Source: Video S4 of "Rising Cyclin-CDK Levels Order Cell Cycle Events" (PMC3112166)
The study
The authors set the mitotic cyclin Clb2 at fixed levels in single budding yeast cells (Saccharomyces cerevisiae) and film how the cells respond. The strain lacks Clb1, Clb3 and Clb4; its only mitotic cyclin, Clb2-YFP, is made when the hormone DOC is given. Cdc20, an activator of the Anaphase Promoting Complex, is made only without methionine.

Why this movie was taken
It is one of the single-cell examples from the spindle experiment. Cells were first depleted of Clb2 and Cdc20, given a short DOC pulse to make Clb2-YFP, held 2 h, then washed free of methionine so Cdc20 could return, and filmed on agar at 30°C. Single panel: cyan is Tub1-CFP (tubulin, marking the spindle); grey appears to be phase contrast, showing cell and bud outlines. The Clb2-YFP signal is not shown. One frame every 3 min, 39 frames; no printed clock or scale bar.

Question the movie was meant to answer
What happens to the spindle's length, shape and position in this cell after Cdc20 is restored, and when?

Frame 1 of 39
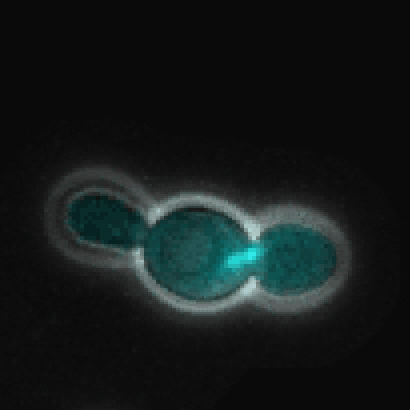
This budding yeast cell appears held in metaphase, with its spindle built and waiting for anaphase. Tub1-CFP marks a short, thick bar of microtubules inside the large round cell body, its leading end at the neck of the right-hand bud and its axis pointing roughly through it. Budding yeast divides with a closed nucleus: the spindle forms between two spindle pole bodies, and astral microtubules and motors position it at the neck.

Mitotic cyclin–Cdk1 promotes assembly of this short spindle. Normally, APC-Cdc20 then triggers securin destruction, freeing separase to cut cohesin so the spindle can elongate through the neck. APC-Cdc20 also starts Clb2 destruction, and Cdh1 and Sic1 help end Cdk activity, allowing spindle disassembly and cytokinesis. Here Clb2-YFP, preset by the DOC pulse, is the only mitotic cyclin, and Cdc20 is just returning, so the film tests how the spindle proceeds from that cyclin level, which is not visible here.

No spindle is visible in the left, elongated lobe, and its diffuse tubulin signal is weaker. It could be an extra bud made during the low-Clb2 period or an attached neighbour from an earlier division; one frame cannot distinguish these.

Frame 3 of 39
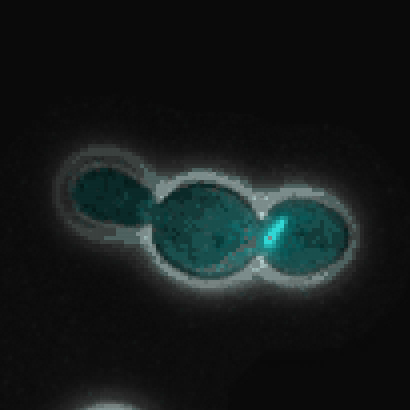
The cell is moving its whole short spindle across the neck into the right-hand bud, without elongating it. Over about 6 min the Tub1-CFP bar goes from the mother side, to straddling the neck, to lying just inside the bud, while keeping about the same length and swinging to a steeper angle across the mother–bud axis. Anaphase would have lengthened it, leaving one pole in the mother, so this looks like positioning force acting on a spindle still in a metaphase-like state.

The likely source is pulling on astral microtubules by bud-cortex dynein or by Kar9–myosin transport. In other work, metaphase-arrested yeast can shuttle the nucleus through the neck this way, and losing Clb4, as here, can weaken the asymmetry that sends only one pole toward the bud. Neither motors nor chromosomes are labelled, so the mechanism is a guess. Cdc20's return has not yet visibly triggered elongation.

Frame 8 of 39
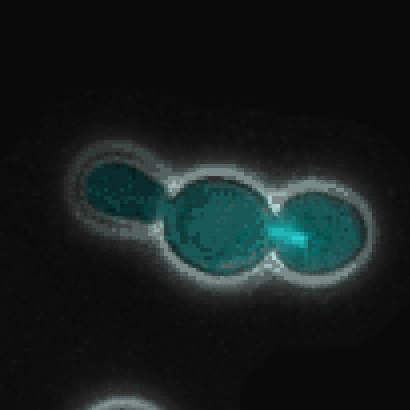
The cell is shuttling its still-short spindle back and forth through the bud neck, so the earlier move into the bud was one swing of an oscillation, not a one-way transfer. Over these 15 min the Tub1-CFP bar returns to the mother side, re-enters the bud, backs up to straddle the neck, then enters the bud again. It now lies nearly along the mother–bud axis, with its rear end at the neck. Each reversal occurs within a 3-min frame interval, and the bar's length changes without a lasting increase; its brief compact form is probably the spindle tilting out of the focal plane.

Such reversals suggest that astral microtubules engage dynein at both mother and bud cortex, with neither side winning for long. In other work, Cdc20-depleted cells do the same: the spindle, its poles and the chromatin repeatedly cross the neck while the nuclear envelope spans it and the nucleolus stays behind (PMC5365125). The nucleus as a whole therefore need not be changing compartment here. Sister chromatids are probably still held by cohesin, so about 21 min into filming, returning Cdc20 has not visibly triggered anaphase; whether it is still too scarce or is being restrained cannot be seen here.

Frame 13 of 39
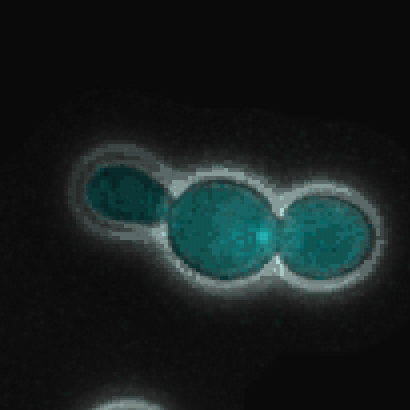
The cell keeps its short spindle swinging through the neck, but in the last 6 min the spindle loses its clear bar form. Tub1-CFP first marks a compact bar in the bud. The bar then backs up to straddle the neck, where its ends lie in mother and bud by 30 min, but it is hardly longer than before, so this is not anaphase elongation. By 33 min the main signal is back in the bud as a blurred patch, and at 36 min only a small spot remains on the mother side of the neck, within a faint haze.

Astral pulling could have swung the spindle end-on or out of focus, which I think is likelier because its position is still reversing. Alternatively, the spindle may be starting to disassemble without elongating, with the spot marking pole-associated microtubules. The brighter cytoplasmic tubulin does not help this second reading: it has risen gradually since the film began, in mother, bud and left lobe alike, rather than only as the bar faded. Return of a sharp bar would favour tilting; its continued absence would favour breakdown.

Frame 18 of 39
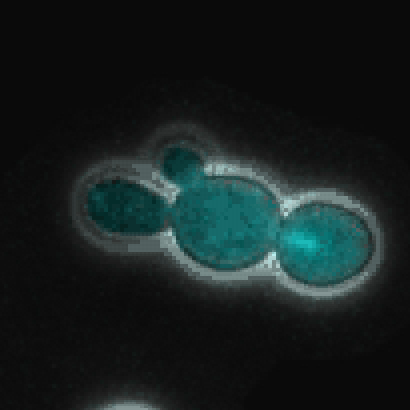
The cell keeps its metaphase-like spindle and pulls it across the mother, so my breakdown alternative now looks wrong and tilting or defocus is the better explanation. Tub1-CFP is still a blurred patch in the right-hand neck at 39 min, but a sharp bar spans that neck by 42 min, sits with its end at the opposite, left-lobe neck at 45 min, returns to the right-hand neck at 48 min and lies inside that bud at 51 min. It shows no lasting elongation, so there is still no visible anaphase.

The mother also has a new bud, faint at 48 min and obvious at 51 min, right beside the left lobe's neck. None is visible at 45 min, and it is already about a third of the mother's width by 51 min, so it probably began earlier, out of focus. The swing at 45 min may therefore have been a pull toward this young bud rather than toward the left lobe; it does not show that astral microtubules reach into that lobe. Clb2–Cdk1 normally restrains new budding, so G1 cyclin–Cdk may be driving it while Clb2 activity is low, perhaps because of its preset level or Cdc20's return. The budding program apparently proceeds without spindle elongation.

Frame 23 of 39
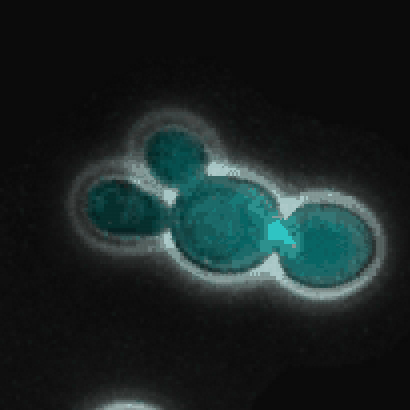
The cell now swings its short spindle between two bud necks while the new bud keeps growing. The Tub1-CFP bar backs out of the right-hand bud by 54 min, lies compact against the new bud's neck at 57 min, is back near the right-hand neck by 60 min, and enters that neck by 66 min. Crossing the mother within one 3-min interval suggests active pulling on astral microtubules, now perhaps captured by the young bud, where Kar9–myosin transport along polarised actin could act. Faint tubulin trailing from the spindle toward the mother cortex at 60–66 min may be such astral microtubules, which would suit dynein pulling.

The bar looks longer at 60 min but compact again by 66 min, so anaphase elongation is still not evident. The new bud enlarges steadily, so its earlier appearance was not just a focus change, as I suggested: growth is under way. Budding thus advances without spindle elongation, consistent with insufficient Clb2 activity to complete mitosis, though Clb2 is unseen and insufficient APC-Cdc20 activity remains possible.

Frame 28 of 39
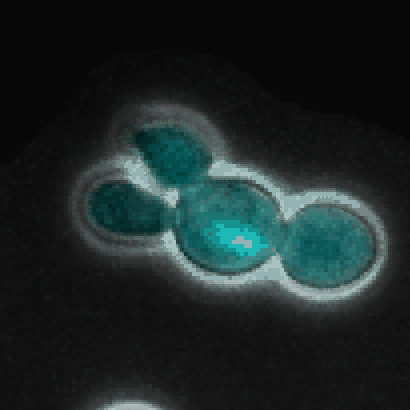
The cell now pulls its single spindle between competing buds, which puts mother, right-hand bud and new bud under one shared pulling system. The Tub1-CFP bar leaves the right-hand neck for the mother cortex by 69 min and pushes into the new bud's neck at 72 min. By 75 min it has crossed the whole mother to lie inside the right-hand bud, then it straddles that neck at 78 min and is back in the mother at 81 min. The 72–75 min crossing is too fast and directed for drift, so astral microtubules are probably pulled by cortical dynein or Kar9–myosin, now with the new bud competing. Repeated passage also shows the right-hand neck remains open, so cytokinesis has not closed it.

At 81 min the bar looks longer and broader but blurred, so defocus could explain it; sustained lengthening would be needed to call anaphase. Meanwhile the new bud keeps growing, so the budding programme still runs ahead of visible spindle elongation.

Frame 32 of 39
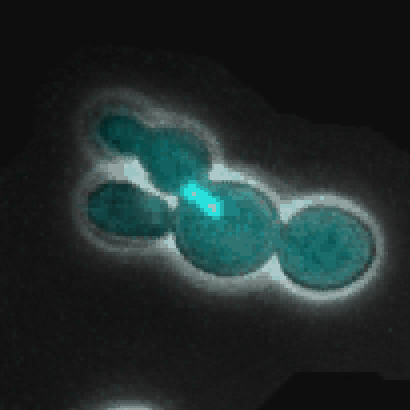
The cell still pulls its short, intact spindle back and forth between the two bud necks, with neither bud winning. From the mother at 81 min, the Tub1-CFP bar enters the right-hand neck at 84 min, crosses to the new bud's neck by 87 min, returns to the right-hand neck at 90 min, and is pushing into the new bud's neck at 93 min. Successive full crossings within 3 min fit astral microtubules repeatedly captured and pulled from opposing cortices, probably by dynein. The bar is shorter and narrower again, so its longer, broader look at 81 min was most likely blur from defocus (tilting would have shortened it), and there is still no anaphase.

The new bud meanwhile pushes out a second lobe from its tip, growing through this interval behind a slight constriction. The bud has apparently repolarised growth, either as renewed apical extension or as another bud; without a septin marker I cannot tell. Mitotic Cdk normally shifts buds from apical to isotropic growth. In the same study's film of an arrested cell given no Clb2, growth repolarises in bursts and adds lobe after lobe to the bud, marked by Spa2 at each new tip. The lobe here looks like one such burst, which would fit low Clb2 activity, though that remains unseen.

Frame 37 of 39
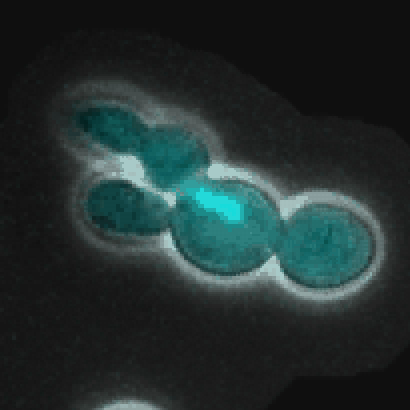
The cell still has a short, intact spindle at 108 min and keeps shuttling it, now spending more of its time near the new bud. The Tub1-CFP bar pushes further into the new bud's neck by 96 min, crosses to the right-hand neck by 99 min, returns by 102 min, straddles the new neck again at 105 min and backs into the mother by 108 min. A faint tubulin extension from its trailing end to that neck is probably an astral microtubule bundle still engaged there. The slightly longer bar at 108 min is within its earlier fluctuations, so it is not evidence of anaphase.

The new bud's second lobe keeps lengthening, mostly before 102 min, into a narrow, elongated form that fits polarised growth under weak mitotic Cdk restraint. Low Clb2 may therefore sustain a spindle without supporting its elongation. Persistent cohesin from insufficient APC-Cdc20 could give the same arrest, and neither is visible here.

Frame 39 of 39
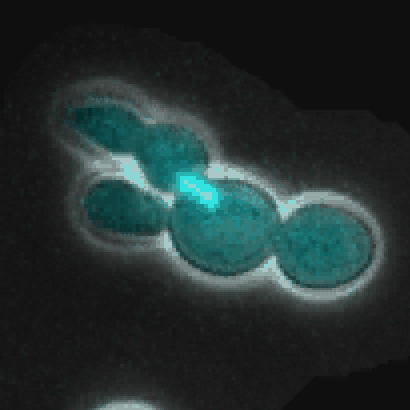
The cell ends the film with its short spindle still intact and still being pulled between buds, 114 min after filming began. The Tub1-CFP bar crosses the mother to just short of the right-hand neck by 111 min and is back in the new bud's neck at 114 min, compact and sharp. It now averages about a quarter longer than early in the film, but it is also broader and never exceeds two-thirds of the mother's diameter, so this is slow creep or blur, not anaphase. In the study's companion film of a cell that does elongate, the spindle outgrows the mother's diameter within 15 min. Probably, astral microtubules here still reach both cortices, so the motors that position the spindle work while the step that elongates it does not.

The spindle neither undergoes visible anaphase nor disassembles, although the cell has grown a new bud with a second lobe. In other work, metaphase-arrested cells rarely rebud unless Cdk1 is inhibited (PMC10120774), so this combination favours low Clb2: enough to maintain a short spindle, too little to elongate it or fully restrain budding. Low Cdk could also act through APC, since Clb2–Cdk phosphorylates and helps activate it (PMC12062237). Clb2-YFP, securin and cohesin readings would be needed to separate these causes.

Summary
In budding yeast, spindle assembly, spindle positioning, anaphase elongation and budding normally advance together under cyclin–Cdk1 and the APC. In this cell they come apart. At 0 min the cell already has a short, metaphase-like spindle on the mother side of the right-hand bud's neck. By 6 min it has moved the whole spindle into that bud, and by 21 min it has shuttled it back and forth through the neck. Tub1-CFP loses its bar form at 33–39 min, but a sharp bar returns by 42 min, so the spindle had probably tilted or left focus. A new bud appears faintly at 48 min and is clearly growing by 66 min. The spindle then swings between the two necks, often crossing the mother within 3 min, probably because cortical motors pull on its astral microtubules. Between 81 and 93 min the new bud extends a second lobe, narrow by 114 min. The spindle is still short and intact at the end.

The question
The spindle stays a short, mostly straight bar and neither enters anaphase nor disassembles during 114 min of filming. Its apparent length creeps up, from about 45% of the mother's diameter in the first half hour to about 55% in the last, but it broadens too, so part of this may be blur. A spindle filmed in this study without restored Cdc20 creeps in the same way. In the companion cell that does elongate after Cdc20 returns, the spindle exceeds the mother's diameter within 15 min and then splits into two separate spots; nothing like that happens here. Its position keeps changing: through the right-hand neck from 3 min, briefly against the left lobe's neck at 45 min, and between the right-hand and new-bud necks from 57 min, ending at the new bud's neck. Frames 1, 8, 23, 32 and 39 show this best. The movie answers clearly for shape and position at 3-min resolution and for the absence of anaphase. It answers partly for small length changes, because tilt, blur and the missing scale bar hide them. It does not show the cause: low Clb2 is favoured, but insufficient APC-Cdc20 activity remains possible.

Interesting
1. The cell makes a new bud, then a second lobe on it, while keeping a short spindle. In the study's other films, an arrested cell without Clb2 adds lobe after lobe, while a cell whose Clb2 pulse builds a spindle keeps one rounded bud. This cell combines the first one's budding with the second one's spindle. Clb2–Cdk1 may be enough to maintain a spindle but too weak to block budding, or Cdk activity may have fallen after Cdc20 returned: the companion cell that completed anaphase rebudded at about 40 min, close to the 48 min here. The rebudding is certain, the cause moderately likely. Clb2-YFP traces, a securin reporter and graded DOC pulses would test it.

2. The spindle alternates between an old and a new bud. Both cortices may capture astral microtubules, with neither holding them. The movement is certain, the motor a guess. Deleting dynein or Kar9, with brighter microtubule imaging, would separate the two pathways.

3. The left lobe has weaker tubulin signal, and I never saw the spindle enter it. The spindle reached that neck at 45 min, but the new bud emerges right beside it and may have been the real target. The lobe may be an earlier daughter sealed off by cytokinesis, or a thinner, still-connected bud. I am unsure. Photobleaching the mother's cytoplasm would show whether they are connected, and a septin or membrane marker would show whether the neck is closed.

